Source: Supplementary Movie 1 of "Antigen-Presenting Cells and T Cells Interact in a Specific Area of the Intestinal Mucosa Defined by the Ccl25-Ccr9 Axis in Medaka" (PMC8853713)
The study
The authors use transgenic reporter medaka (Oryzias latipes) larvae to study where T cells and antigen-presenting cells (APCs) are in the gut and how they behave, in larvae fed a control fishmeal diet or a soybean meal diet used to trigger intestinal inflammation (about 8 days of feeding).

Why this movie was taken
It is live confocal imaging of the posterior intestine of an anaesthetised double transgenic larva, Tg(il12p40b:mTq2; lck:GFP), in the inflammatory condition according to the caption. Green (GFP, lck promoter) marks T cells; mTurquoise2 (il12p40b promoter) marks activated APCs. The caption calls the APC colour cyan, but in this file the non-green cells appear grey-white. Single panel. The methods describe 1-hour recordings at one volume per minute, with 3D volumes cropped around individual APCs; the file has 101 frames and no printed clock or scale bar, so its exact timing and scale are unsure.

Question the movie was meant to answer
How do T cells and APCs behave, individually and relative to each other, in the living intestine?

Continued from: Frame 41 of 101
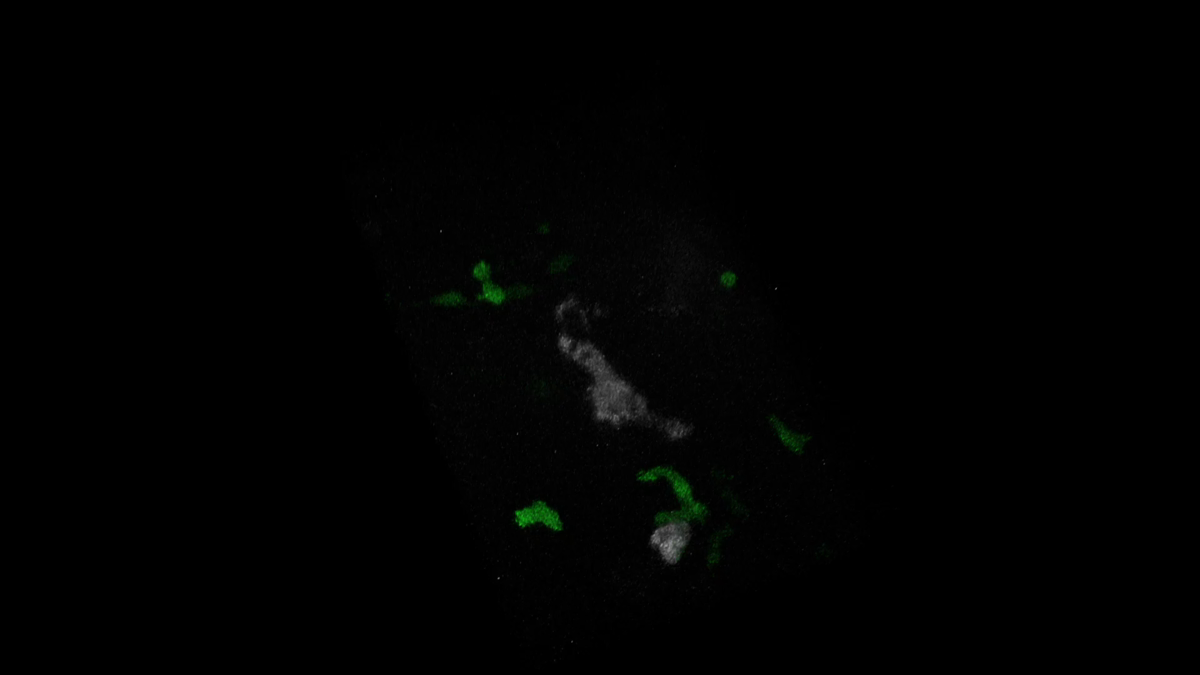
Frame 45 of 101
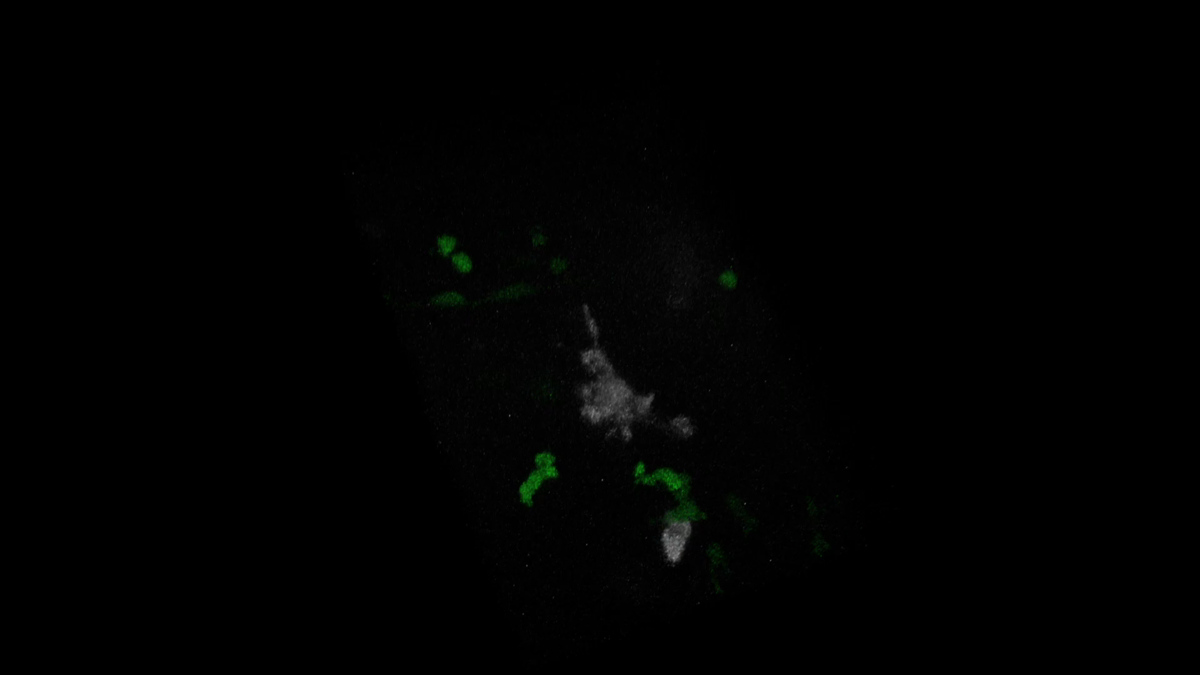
The anchored APC swaps a few large processes for several short ones, and the isolated T cell beyond the cluster keeps closing on it. The ring at the APC's far end collapses into a bulb by frame 43, then a thin spike by frame 45; with no lasting enclosure, this favours transient curling over wrapping a cell. The arm beneath shortens as the body broadens and sprouts small protrusions, some toward the T cells. The isolated T cell curls at frame 42, grows a new front and crawls toward the APC, roughly halving the gap by frame 45; attraction or random turning could explain this.

The far pair of T-cell bodies moves away from the retreating arm in tandem and separates into two round parts. Together they are no larger than the rounded cell and lobe seen before, so they are probably one stretched cell whose link is too thin to see, although two small cells or a division cannot be excluded. The T cell that had bent inward from the other edge rounds up, then vanishes by frame 44, probably leaving the volume. The migrating reporter cell narrows, yet the broad T cell stays at its front, extending their association.

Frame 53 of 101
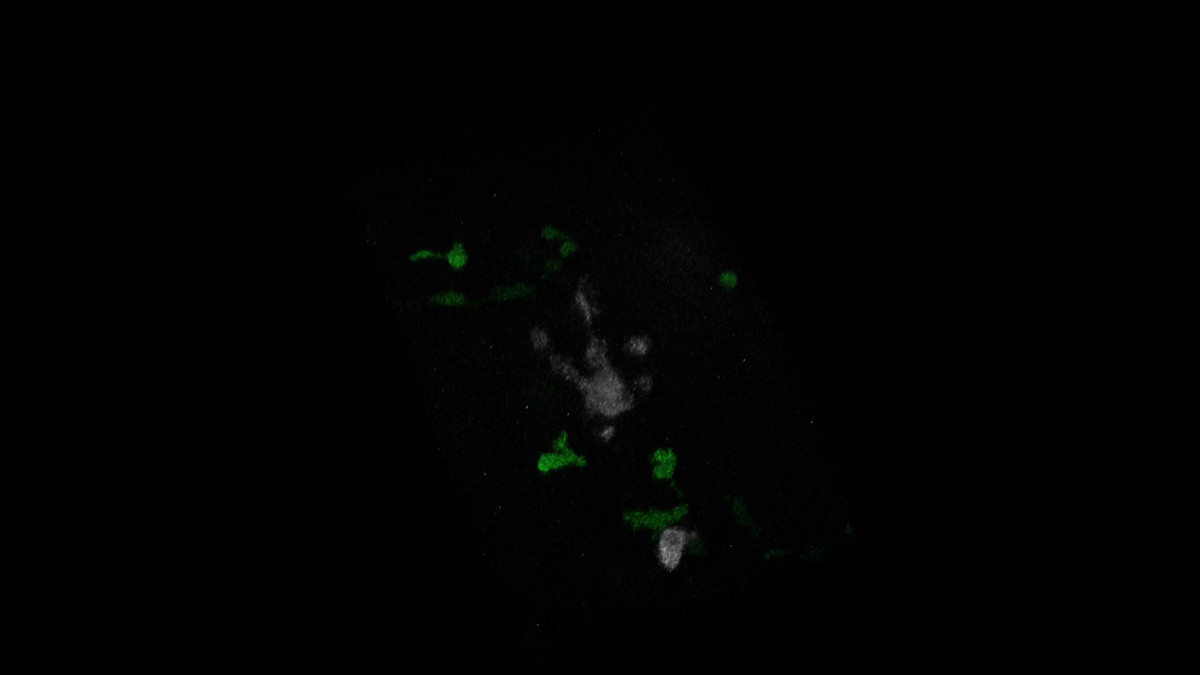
The anchored APC and the isolated T cell now probe close to each other without a clear contact. The APC withdraws its process facing the cluster by frame 48, then extends bulb-tipped processes from its underside. Meanwhile, the T cell grows several protrusions at frame 46 and repolarises, sending extensions toward them. The gap is smallest around frames 50-52, before most of those APC processes retract. The APC shifts its reach to a long process on the opposite side, again with little body movement.

The hooked T cell retracts its hook and pulls away from the broad T cell, leaving a thinning strand, probably its trailing tail. The broad T cell stretches sideways as the migrating reporter cell's front notches, then curls a lobe toward a dim T cell reaching its flank. The two remain close, but the apposition loosens, so the meeting may be ending. In the far pair, the parts rejoin at frame 48 and a thin strand links them by frame 49, then shortens and lengthens, further supporting one cell with a bulbous protrusion.

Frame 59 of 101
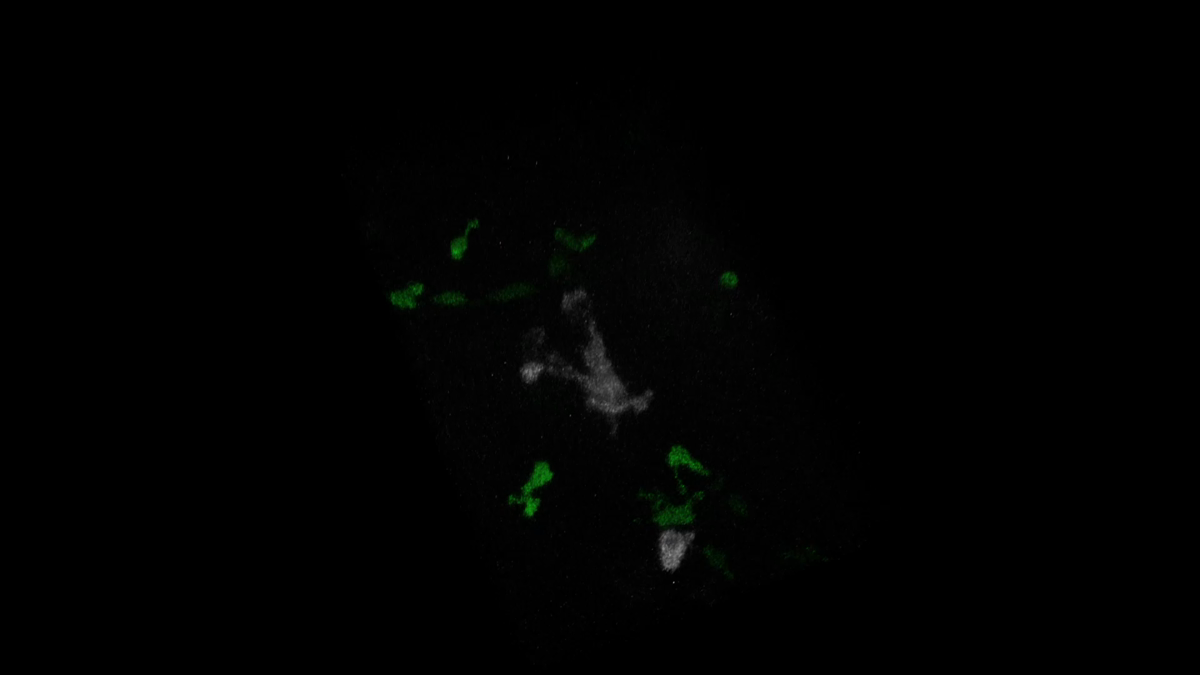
The isolated T cell abandons its approach to the anchored APC. It gathers in its extensions by frames 54-55, opens into a V at frame 57, then withdraws the arm on one side and stretches away, its leading end branching by frame 59. The near encounter therefore led to no visible arrest, while the APC redirects its own reach: it loses the detached-looking bulb by frame 57, strengthens the opposite arm and grows a branched process from its lower body. Its underside dot becomes a thin spike, probably a dendrite tip.

The formerly hooked T cell probes toward the APC until frame 56, then turns aside. Its strand to the broad T cell thickens at frames 57-58 before breaking up, so it may be an active protrusion or T-cell tether rather than the simple trailing tail I suggested. The broad T cell withdraws its lobe from the migrating reporter cell, and the dim T cell leaves its flank, further loosening that meeting.

In the far pair, the extension collapses into one body, then regrows in another direction, strongly favouring a single cell. Another T cell enters at the edge.

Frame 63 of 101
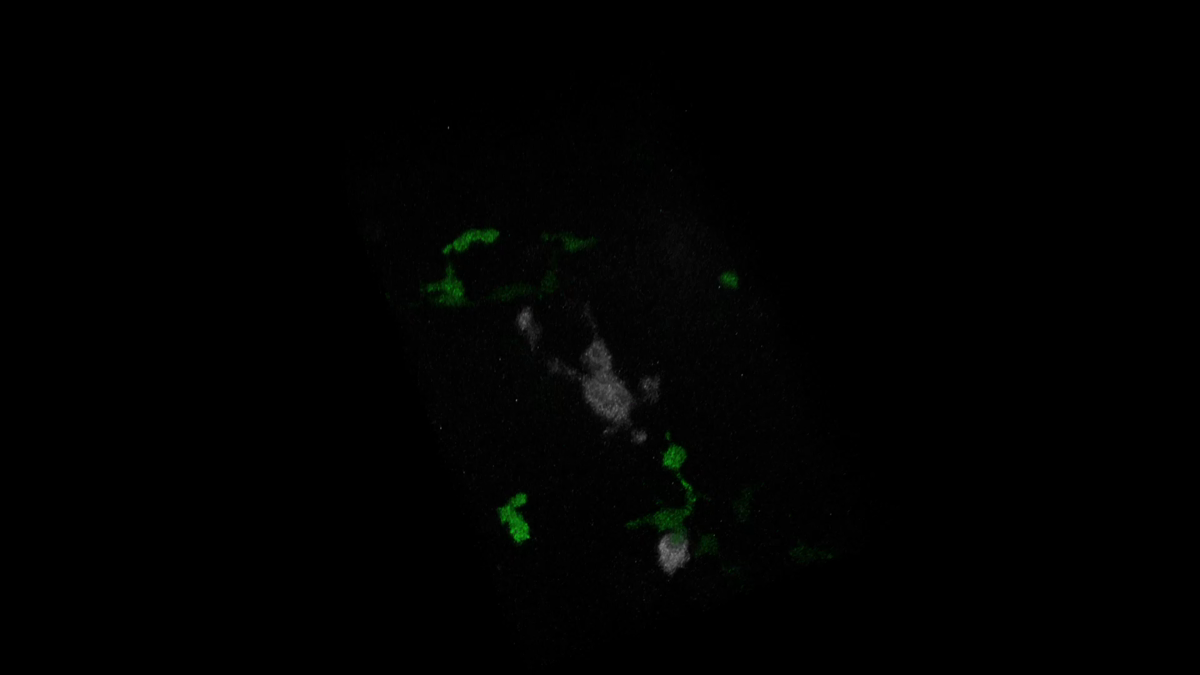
The anchored APC and the formerly hooked T cell turn back toward each other. The APC lengthens a lower process from frame 61 into a bulb-tipped dendrite, while the T cell drops its sideways front, rounds up and raises a small protrusion toward it by frame 62. Mutual attraction or coincident probing could explain this, and a narrow gap remains at frame 63. The T cell's strand to the broad T cell re-forms and thickens, favouring a persistent link that sometimes becomes too thin to see over a trailing tail.

The broad T cell stands off from the stalled reporter cell by a narrow gap at frames 60-62, the first visible break in their apposition, then withdraws most of its side lobes and overlaps the reporter cell's front by frame 63. Their meeting therefore pauses and resumes in projection, and did not end as the loosening had suggested, though overlap may exaggerate the renewed contact.

Elsewhere, the APC reshapes its opposite arm into a thin thread ending in a bulb, while the isolated T cell crawls farther off. The edge newcomer moves inward, merges in projection with a dim cell and sends a process toward a neighbour that has elongated.

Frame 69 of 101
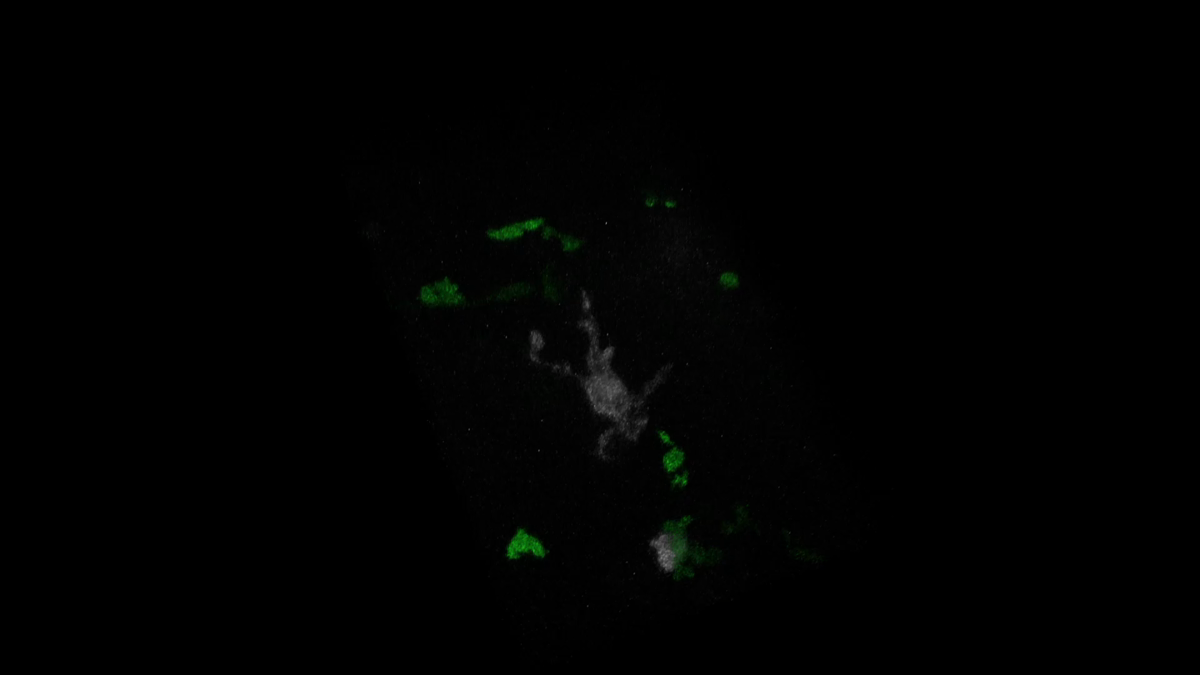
The broad T cell now crawls along the stalled reporter cell while staying beside it, and a second T cell joins them. The broad T cell withdraws its side lobe by frame 65, advances down one flank and reaches the rear by frames 67-69. This argues against an encounter fixed at one spot and suggests a mobile contact, although the T cell could be passing above or below. From frame 68 a dim T cell comes up against the same flank and merges with it in projection, so which T cell holds which stretch becomes hard to tell.

The anchored APC and formerly hooked T cell probe out of step. The APC has withdrawn its lower process by frames 65-66, just as the T cell extends a bulb-tipped protrusion. The T cell shortens this as the APC regrows, fanning out a faint sheet at frame 68 that resolves into branches by frame 69. A small gap persists, and the T-cell body barely moves. Its strand to the broad T cell breaks up, weakening my persistent-link reading; only a short rear process regrows.

The isolated T cell extends away, forks, then rounds up and turns sideways. The edge newcomer meets its elongated neighbour at frames 64-65, but that cell crawls on, indicating a brief encounter.

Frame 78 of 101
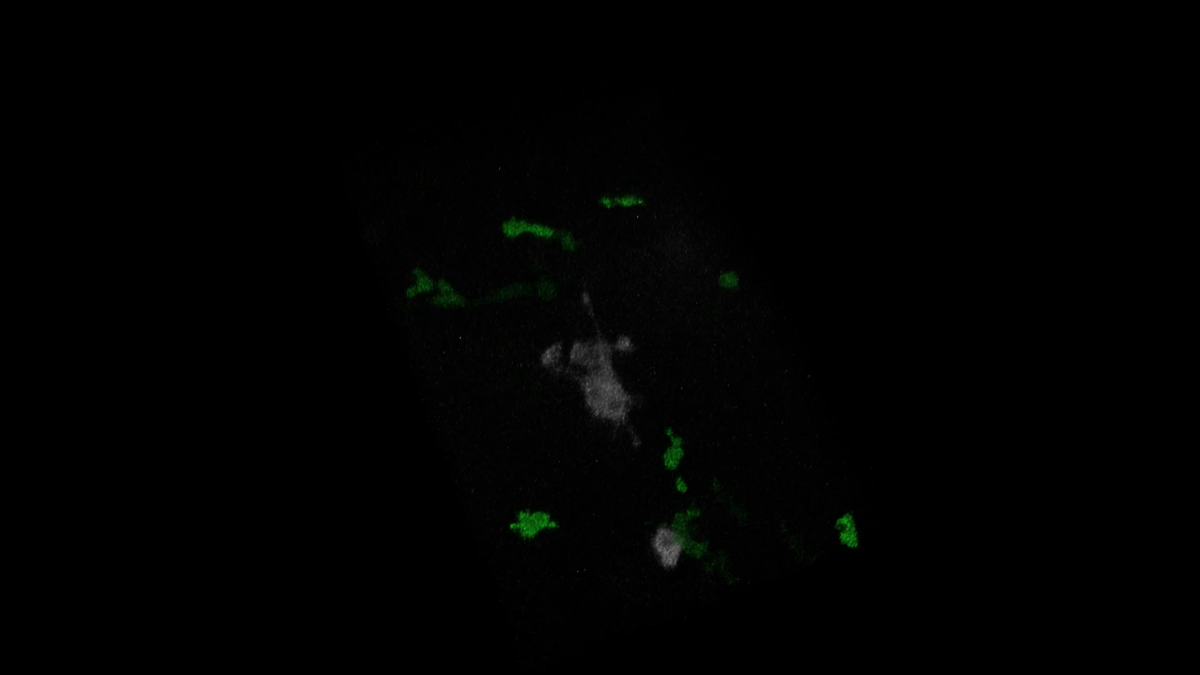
The anchored APC and the formerly hooked T cell again probe alternately rather than locking together. The APC gathers its lower branches into a bulb facing the T cell by frame 71, just as the T cell loses its front protrusion and rounds up. The bulb then shrinks and is gone by frame 75; the T cell's front regrows afterward, opposite only a thin APC spike. The T cell's rear strand stretches until its tip meets the broad T cell in projection at frame 75, then breaks up by frames 77-78, which suits an active, intermittent tether between T cells better than a fixed link.

The APC meanwhile shifts its reach to its other end. Its long dendrite spreads a foot against a near-stationary dim T cell at frames 71-73, then thins to a thread. Lobes and bulbs swell at its base just as the lower bulb is lost, probably cytoplasm moved from one process to others.

The broad T cell leaves the reporter cell's rear but stays over its shoulder and flank. The dim T cell still presses on the same side, so the association looks mobile and probably involves two T cells. The edge newcomer and dim cell partly separate, confirming two cells, and another T cell enters at the opposite edge.

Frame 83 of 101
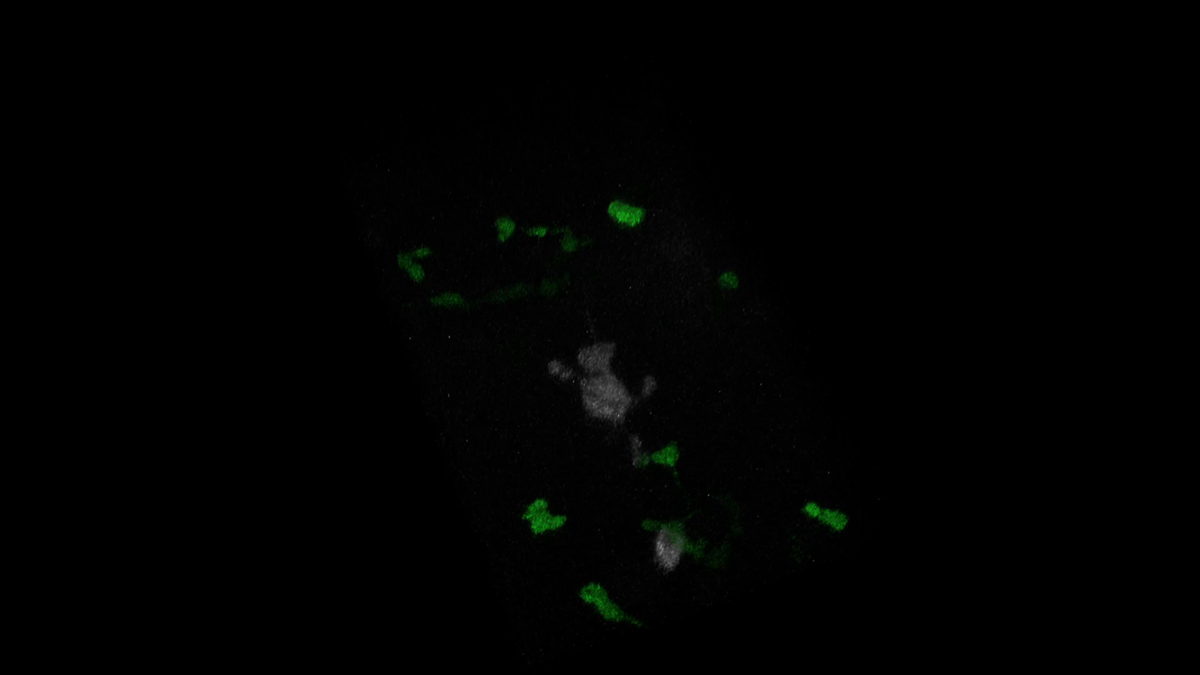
The anchored APC and the formerly hooked T cell now extend together, and for the first time their tips appear to meet. The APC's thin spike swells into a bulb by frame 80, then lengthens past the T cell's side. The T cell drops its earlier front and turns sideways toward it by frame 79. At frames 82-83 it sends out a dim process that overlaps the dendrite's tip, while its body narrows on that side. This could begin antigen scanning, but one or two frames of projected overlap cannot show a stable synapse. Its rear fragment is drawn in by frame 81, supporting an intermittent protrusion.

The APC also replaces a bulb at its far end with a new one on its flank, while its long dendrite fades to a thread. The broad T cell sends a lobe across the stalled reporter cell's front, so this association continues to shift. Two bright T cells crawl in from the edges; one first appears at frame 81.

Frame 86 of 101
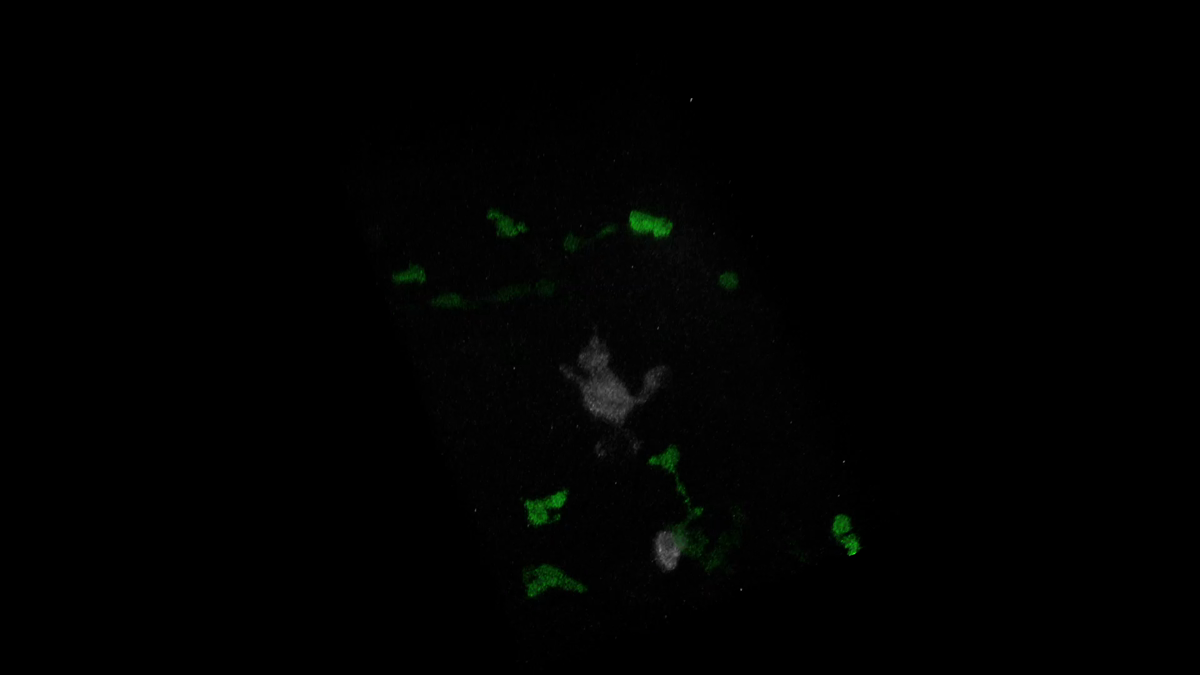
The first apparent touch between the anchored APC and the formerly hooked T cell is brief, and both sides let go. The T cell shortens its dim process to a point that still meets the dendrite at frame 84. The APC then draws that dendrite into a bulb and thins it, opening a clear gap by frame 86. With no lasting arrest or growing interface, this looks more like a short probe than a stable synapse, though the T cell still points toward the APC. The APC grows a faint second process beside the retreating one and lengthens its flank bulb into a stalk with a broad tip.

At its rear, the T cell rebuilds its strand at frame 84, and the swollen tip meets the broad T cell in projection by frame 86, again fitting an active, intermittent protrusion. The broad T cell withdraws its lobe across the stalled reporter cell's front but stays against its shoulder, so that association persists. A bright T cell from the edge crawls past more than a cell diameter from the reporter cell and farther still from the APC, so it passes outside their visible reach and does not test whether they would hold it.

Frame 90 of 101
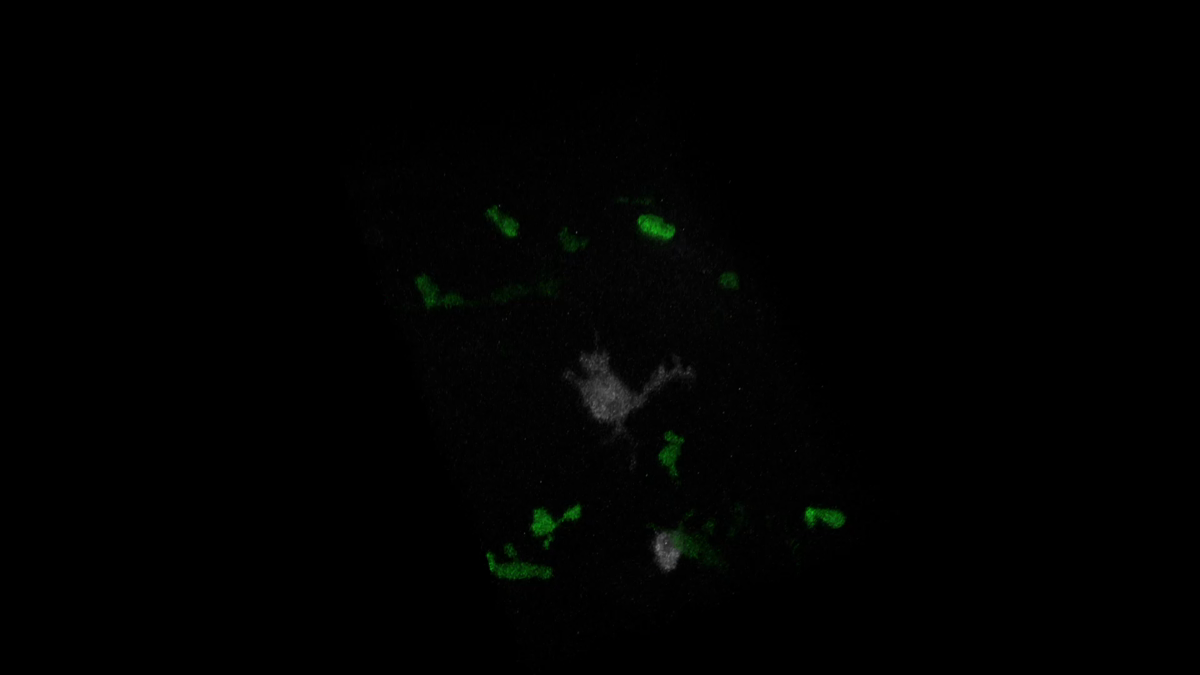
The formerly hooked T cell turns away from the APC process it had briefly touched and builds a new front along the APC's flank. It makes one last sideways reach at frame 87 without clear overlap. By frame 88 it extends in another direction, and by frame 90 this forked extension is its front, with the sideways point gone. The rear strand breaks up and is mostly drawn in, consistent with one actin-rich front taking over.

The APC also redistributes its reach: its lower pair fades to a thin thread, while the flank stalk's broad tip splits into finger-like branches on the side the T cell now faces. This could be mutual guidance or coincident probing; a wide gap remains.

Nearby, one T cell rounds up, then extends a bulb-tipped process. Another briefly forms a ring at frame 88, probably from its own protrusions meeting, then flattens and crawls off. The broad T cell stretches away but keeps one end against the stationary reporter cell, so their association persists.

